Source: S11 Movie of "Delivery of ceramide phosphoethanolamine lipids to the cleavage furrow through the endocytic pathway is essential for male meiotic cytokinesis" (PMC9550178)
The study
The authors ask what CPE, the fly analogue of sphingomyelin, does during spermatogenesis, especially in male meiotic cytokinesis, using mutants, lipid analysis, live imaging and electron microscopy.

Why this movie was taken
It follows a CPE probe and an endosome marker together in live spermatocytes, released from dissected testes into culture medium and filmed around meiosis I. The cells express EYFP-Rab7 from its own promoter (late endosome marker; apparently green). They were incubated with purified PlyA2-mCherry, a recombinant mushroom-derived protein that binds CPE (apparently orange), then washed. The colour assignment is inferred; yellow would be overlap. Spinning disk confocal z-stacks, shown as one panel, apparently a 3D rendering inside a box frame. The printed clock runs from 0 to about 1 h 59 min over 120 frames, about 1 min apart (small print; the general methods say 2 min). Scale bar apparently 7 µm.

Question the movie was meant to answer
Where are the Rab7 marker and the CPE probe in spermatocytes over time, do they overlap, and does their distribution change if cells divide?

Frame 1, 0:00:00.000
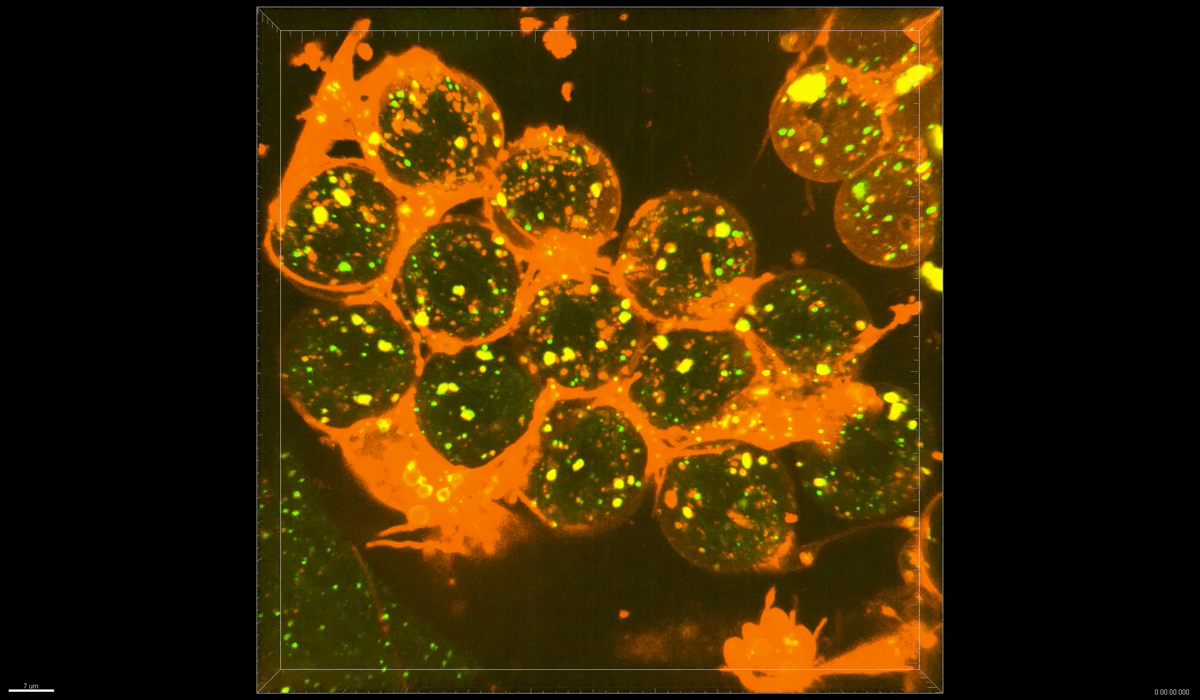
These are primary spermatocytes, which in flies grow as cysts of 16 sister cells joined by ring canals and wrapped by somatic cyst cells, before two meiotic divisions with incomplete cytokinesis. About a dozen spermatocytes, each roughly 20 µm across, lie together here, probably from one cyst. Cleavage needs new membrane at the furrow, and in other cells endosomes help deliver it. The experiment asks whether CPE travels through Rab7 late endosomes and whether that pool is redistributed if the cells divide.

The spermatocytes are round and unfurrowed, so none is visibly in cytokinesis. PlyA2 was added from outside, so probe in internal vesicles most likely entered by endocytosis with CPE-bearing surface membrane. Uptake is already well advanced: the largest bodies carry both Rab7 and probe, consistent with CPE reaching late endosomes. Many smaller puncta carry only one marker, perhaps earlier endosomes holding probe and Rab7 compartments it has not reached. Cells differ, with the uppermost ones holding many more probe-only vesicles. Vesicle-poor centres could be nuclei or early spindles, since fly spermatocyte spindles stay wrapped in membranes with mitochondria outside (PMC8870657).

The strongest probe signal lies between the spermatocytes, in sheets with thin extensions, probably cyst cells or their remnants. Labelling is uneven: a large neighbour has Rab7 puncta but little probe, while a separate group of round cells has probe over the whole surface, many Rab7-only puncta and a few very large double-positive masses.

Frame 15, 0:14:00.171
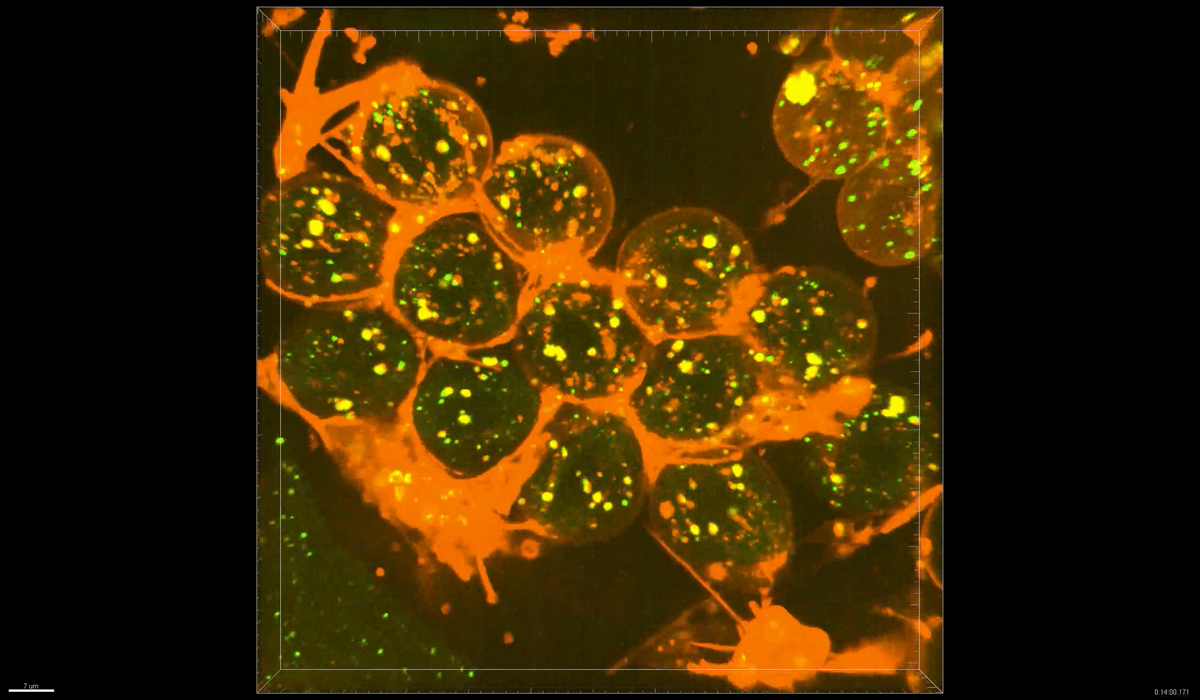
The spermatocytes have not entered cytokinesis: after 14 minutes all are still round, with no furrow and central regions still poor in vesicles. That fits either an intact nucleus or a spindle growing inside its membrane envelope, and neither marker tells them apart. Their endosomes move, but the overall arrangement holds. Large bodies carrying both Rab7 and PlyA2 persist throughout, so the overlap is a lasting feature rather than a chance crossing of vesicles. In the uppermost cells the small probe-only puncta look somewhat sparser and double-positive bodies more prominent. This could be endosome fusion or maturation carrying CPE into Rab7 compartments, but shifts in depth could give the same impression.

The fastest activity is outside the germ cells. Beside the cluster, a strongly labelled cell sends out a thick process within minutes, loses most of it, then reaches toward the lowest spermatocyte with a thin thread. Such remodelling indicates living, motile cells, probably somatic, rather than inert remnants. The large neighbour still has Rab7 puncta and almost no probe.

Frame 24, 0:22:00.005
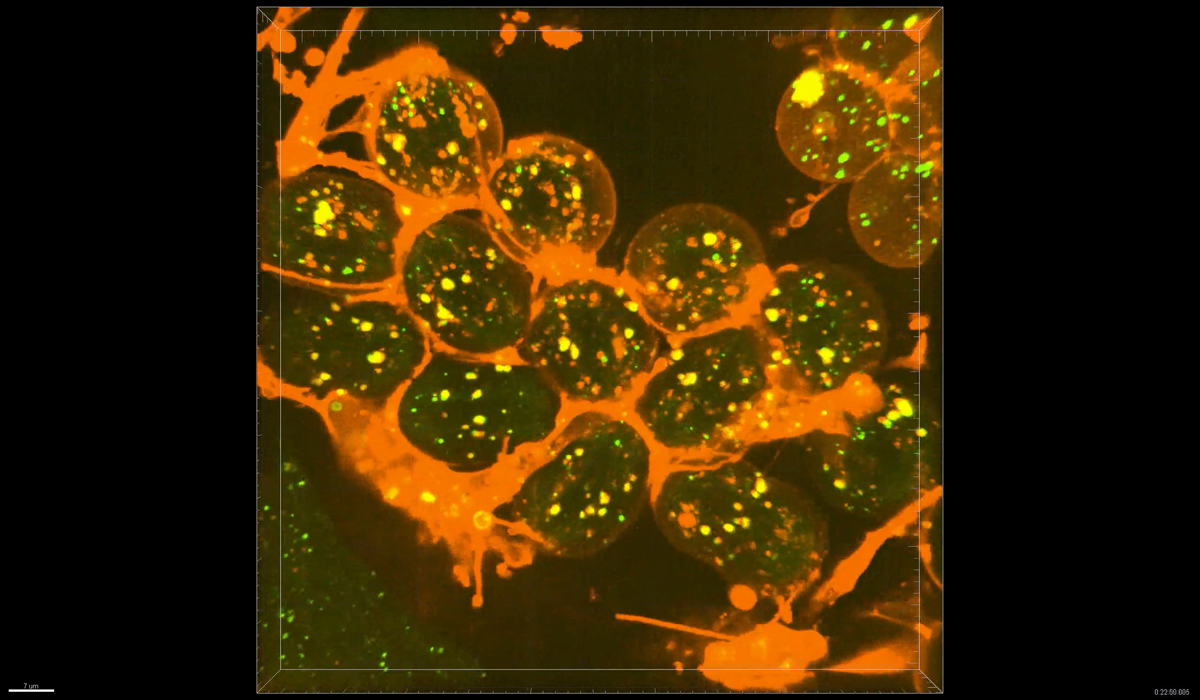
The cluster now seems to be entering anaphase of meiosis I. Several spermatocytes change from round to oval within about eight minutes, most clearly the lowest one and the cells along the lower and left sides, while the uppermost cells stay nearly round. Elongation along different axes, even where a cell has free space, fits spindles driving the cells apart better than a common squeeze from the somatic sheets. Near-synchrony is expected of ring-canal-linked sisters. No convincing furrow has formed yet.

If this is anaphase, the vesicle-poor centres of these cells are spindle territory, which membranes keep apart from the surrounding organelles in fly spermatocytes (PMC8870657). In the study's control cyst, the spindle protein Feo leaves the nuclei at least 20 minutes before it bundles at the midzone, so these cells had probably begun meiosis close to the start of filming.

Large bodies carrying both Rab7 and PlyA2 remain scattered through the elongating cells, without clear gathering at the poles or midzone, so any redistribution toward a furrow has yet to begin. Outside, the motile cell's thin process has let go of the lowest spermatocyte and swung away.

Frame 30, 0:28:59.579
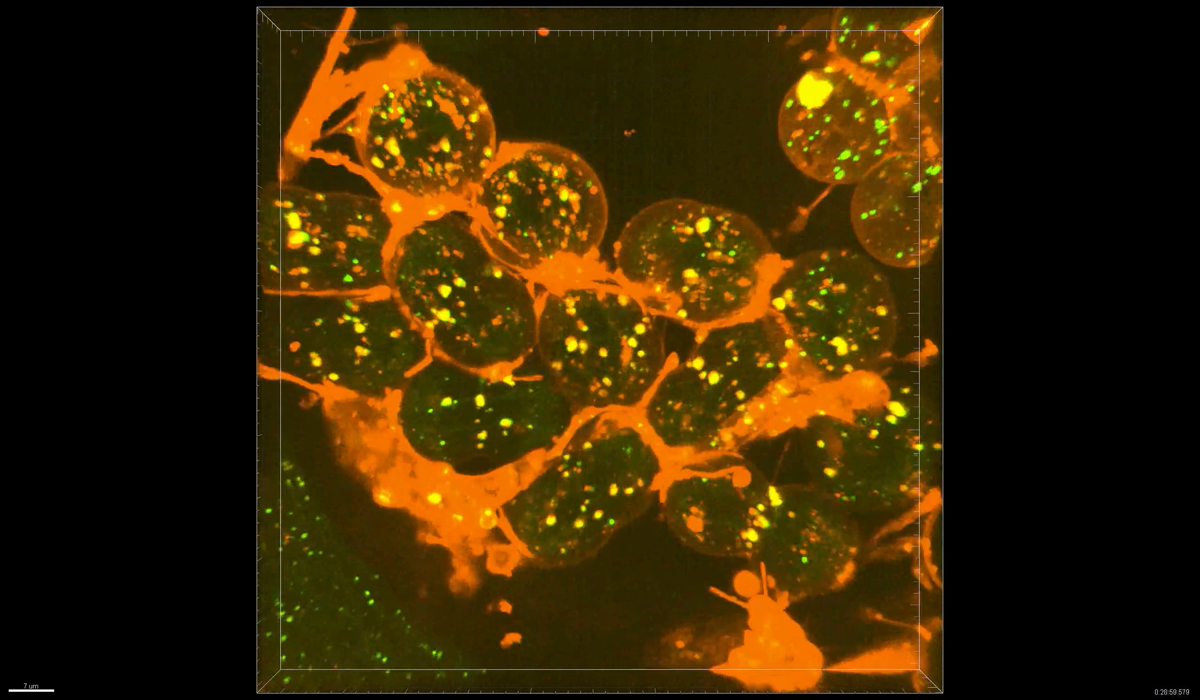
The lowest spermatocyte on the right has begun cytokinesis, which supports the anaphase reading. It lengthens first, then its sides draw in around the middle, and within a few minutes it has two lobes joined by a broad waist, as a contracting actomyosin ring would produce. Its large bodies carrying both Rab7 and PlyA2, loosely scattered through the middle before, now form a row across the waist, building up as the furrow deepens. CPE-bearing late endosomes therefore concentrate at the division plane, though not all do: a large probe-only body stays inside one lobe.

Transport along central spindle microtubules could gather them there, perhaps to supply furrow membrane, but confinement by the narrowing waist could contribute. Neither membrane fusion nor delivery is visible.

Its sisters lag by minutes. The neighbouring lower cell, the left-centre cell and one on the upper right are now more oval but not clearly furrowed, while the two uppermost remain round.

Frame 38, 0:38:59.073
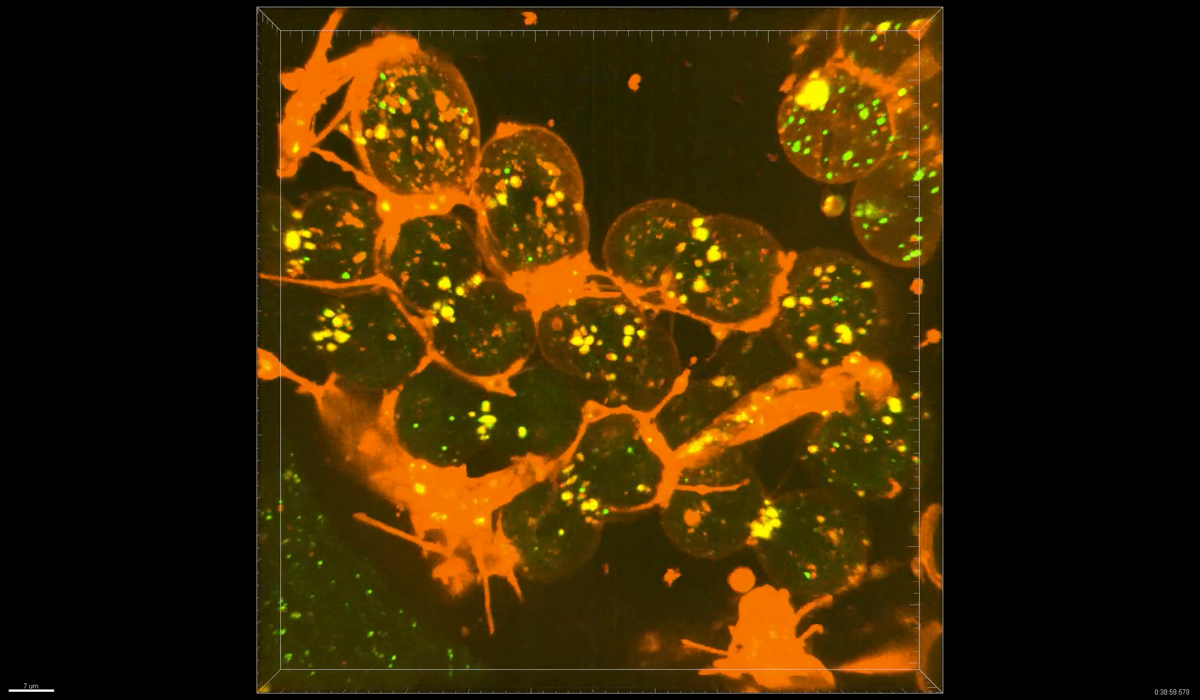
Cytokinesis is now spreading through the cyst, with minutes between sisters. The left-centre spermatocyte furrows first, then the upper-right cell and the lower neighbour, each now two rounded lobes. The two uppermost cells, round until now, are elongating, so they lag rather than being arrested; only the two at the right edge are still round.

The gathering of large Rab7 and PlyA2 double-positive bodies repeats in the furrowed cells, where they lie along the junction between the lobes. Two cells at the far left also draw theirs into tight groups, though their other daughters are hidden at the edge of the imaged volume. In the first cell to divide, the row has condensed into a compact clump as the waist narrowed, probably because the shrinking ring and central spindle pack them together. In the oval cell at lower left, a row forms straight across the middle while its furrow is only a shallow notch on the visible side. That weakens simple squeezing as the main cause and favours active transport or capture at the midzone.

Recruitment is selective: the first cell's large probe-only body stays in its lobe, and smaller puncta remain scattered. Whether the clustered endosomes feed membrane to the furrow is still unresolved.

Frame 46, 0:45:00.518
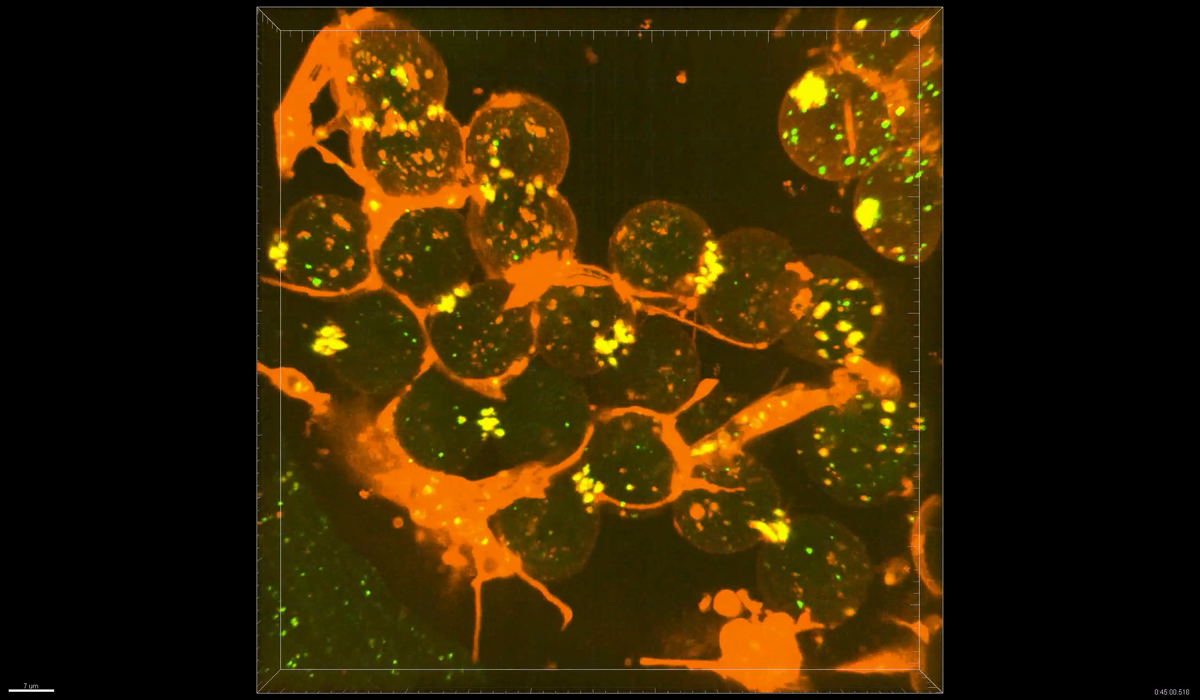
Most of the visible cyst is now in cytokinesis. The two uppermost spermatocytes, oval until late in this interval, furrow within a few minutes of each other and become two-lobed, confirming that they were only lagging. Their double-positive bodies are still loose as the waist forms, with some now along the junction, while many probe-only vesicles stay in both lobes.

In cells further along, the late endosomes carrying Rab7 and CPE probe compact where the lobes meet. The central spermatocyte's scattered bodies draw into a clump as its lobes separate; the upper-right, left-centre and lower cells tighten theirs, leaving daughter interiors depleted of large double-positive bodies. Constricting spindle microtubules probably bundle them.

The lower-left cell's furrow also deepens: a wedge-shaped gap opens on its free side and points at its midzone cluster, while the somatic sheets hide the opposite side. In this cell the row of endosomes was in place before the notch was deep, whereas in the uppermost cells the waist comes first. Gathering and ingression are therefore not locked in one order, so the endosomes are unlikely to be merely swept along by the furrow. Two cells at the right edge keep scattered bodies and are not visibly furrowed.

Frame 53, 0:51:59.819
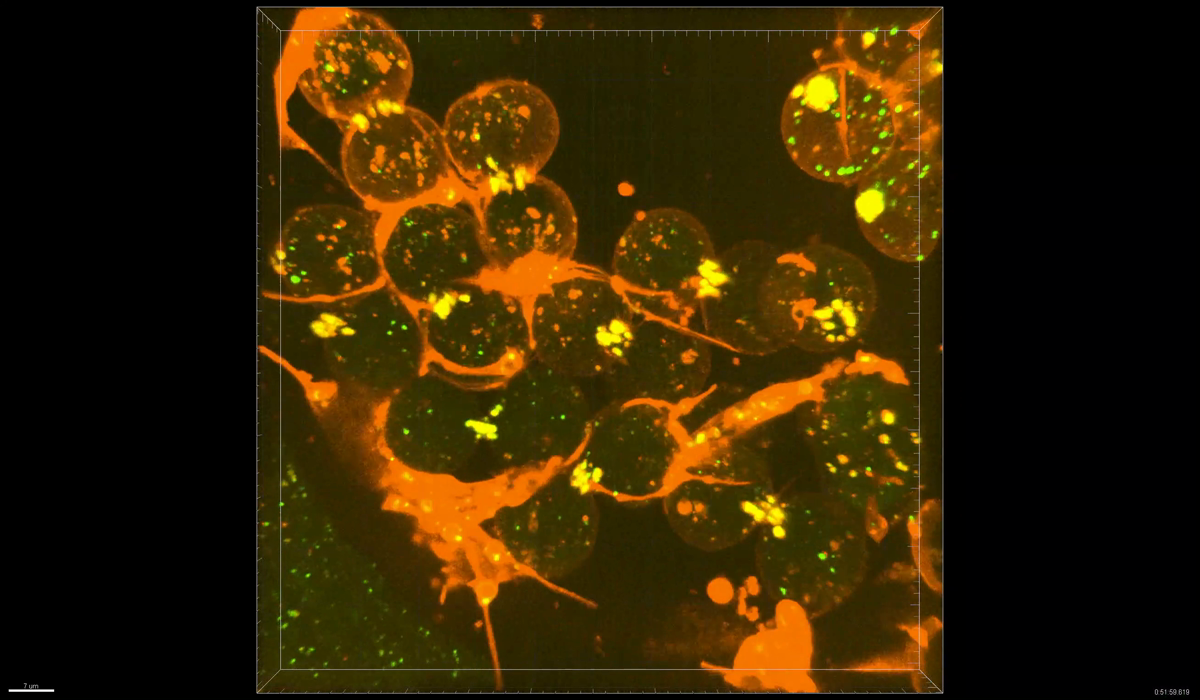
The late spermatocytes are now catching up, showing that endosome gathering and furrowing progress together in these cells. In the two uppermost ones the waist tightens into a sharp junction between two rounded daughters, and their loose double-positive bodies draw into a row there within about four minutes. Many of these bodies then look like short parallel rods pointing from one daughter to the other. That orientation suggests attachment to central spindle microtubules, though the microtubules are unlabelled. Large probe-only vesicles still stay in both daughters, so recruitment remains selective for compartments carrying Rab7 as well as CPE.

One right-edge spermatocyte also joins in: its scattered bodies converge into a tight, ring-like group while its outline stays round. It may be dividing along the viewing axis, hiding a furrow. Its lower neighbour keeps scattered bodies.

In the earlier dividers the clusters persist, the lower-right one looking slightly looser. No clear dispersal back into daughters is visible, suggesting that retention at the midzone outlasts rapid ingression.

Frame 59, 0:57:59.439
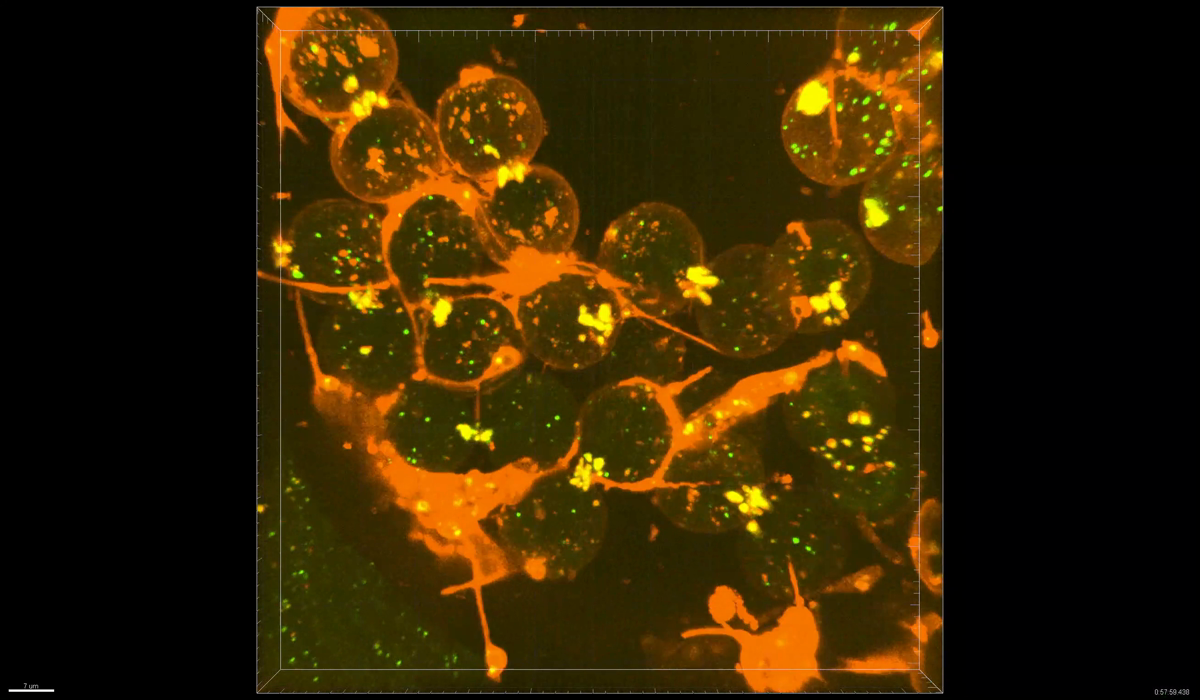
Late cytokinesis is consolidating: the daughters stay round and paired while Rab7 endosomes carrying the CPE probe are held where they meet. In the two uppermost pairs, the rods that spanned the junction pack into smaller clumps, probably as constriction bundles the central spindle. The right-edge cell's ring-like group also closes into a clump, as expected if its contracting ring was being viewed end-on.

The last scattered cell, below it, is now joining: its double-positive bodies draw into a loose band across the middle late in the interval, and its outline starts to look two-lobed. The lower-left cell now shows two rounded lobes with a faint boundary meeting its cluster, so it has divided along with its sisters and gathers endosomes at an ordinary furrow.

In two earlier dividers along the lower side, the clusters look like rosettes of separate bodies, suggesting reorganisation as spindle bundles remodel. The cyst's total area of double-positive signal has stayed nearly level since the first cell furrowed, so no large consumption of this pool accompanies ingression, although clumping in projection makes this a rough measure and membrane delivery remains untested. Large probe-only vesicles stay inside the uppermost daughters.

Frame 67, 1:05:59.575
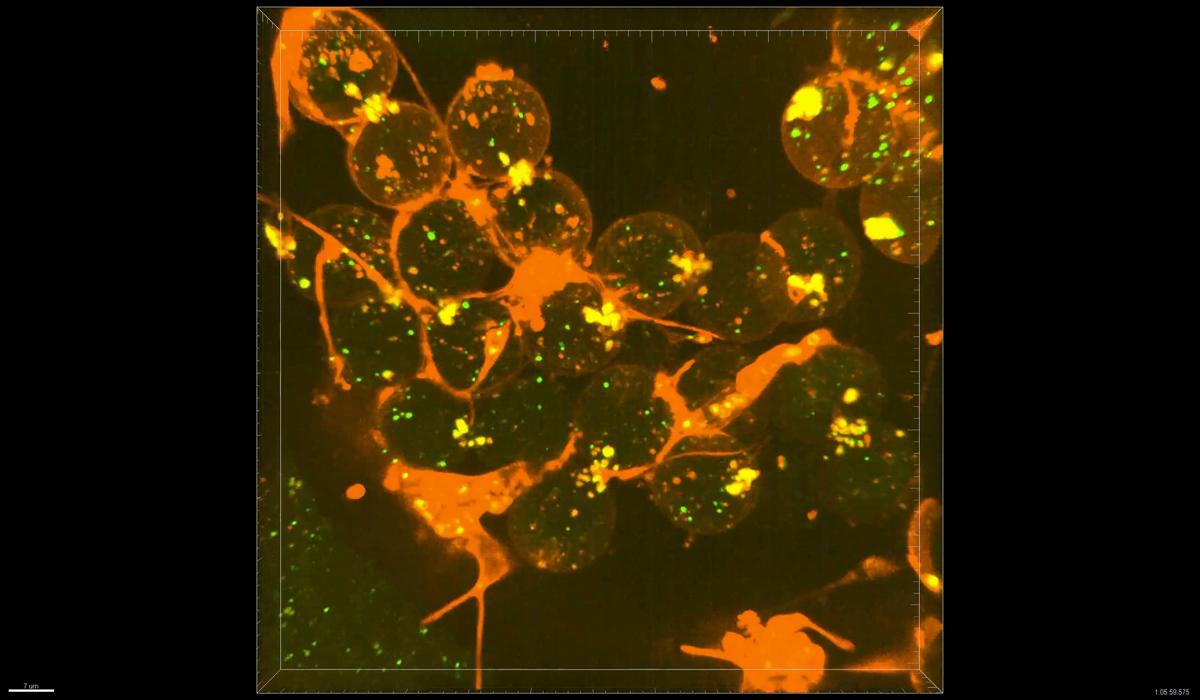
The last lagging spermatocyte, at the lower right edge, now catches up. Its Rab7 and CPE-probe double-positive bodies, first a loose band, draw into a rosette between two lobes within about eight minutes, leaving at least one body outside. With this cell, gathering at the division plane holds for essentially every visible dividing cell.

In some earlier dividers, the clusters are now loosening. The lower-side rosette spreads into separate bodies along the daughter junction, and the cluster in the upper-right pair becomes more ragged. The left-centre cluster also looks smaller, although a shifting somatic process partly covers it. This probably reflects central spindle disassembly releasing endosomes, but most have not returned to daughter interiors. The uppermost pairs keep compact clumps and probe-only vesicles. Small Rab7-only puncta become easier to see in several early daughters, perhaps as endosomes re-form there.

The lowest right pair rearranges within about four minutes: its lower daughter dims steadily and then vanishes while its sister stays round. That gradual fading suggests the pair pivots and the daughter sinks out of the rendered depth, so furrow regression is unlikely though not excluded.

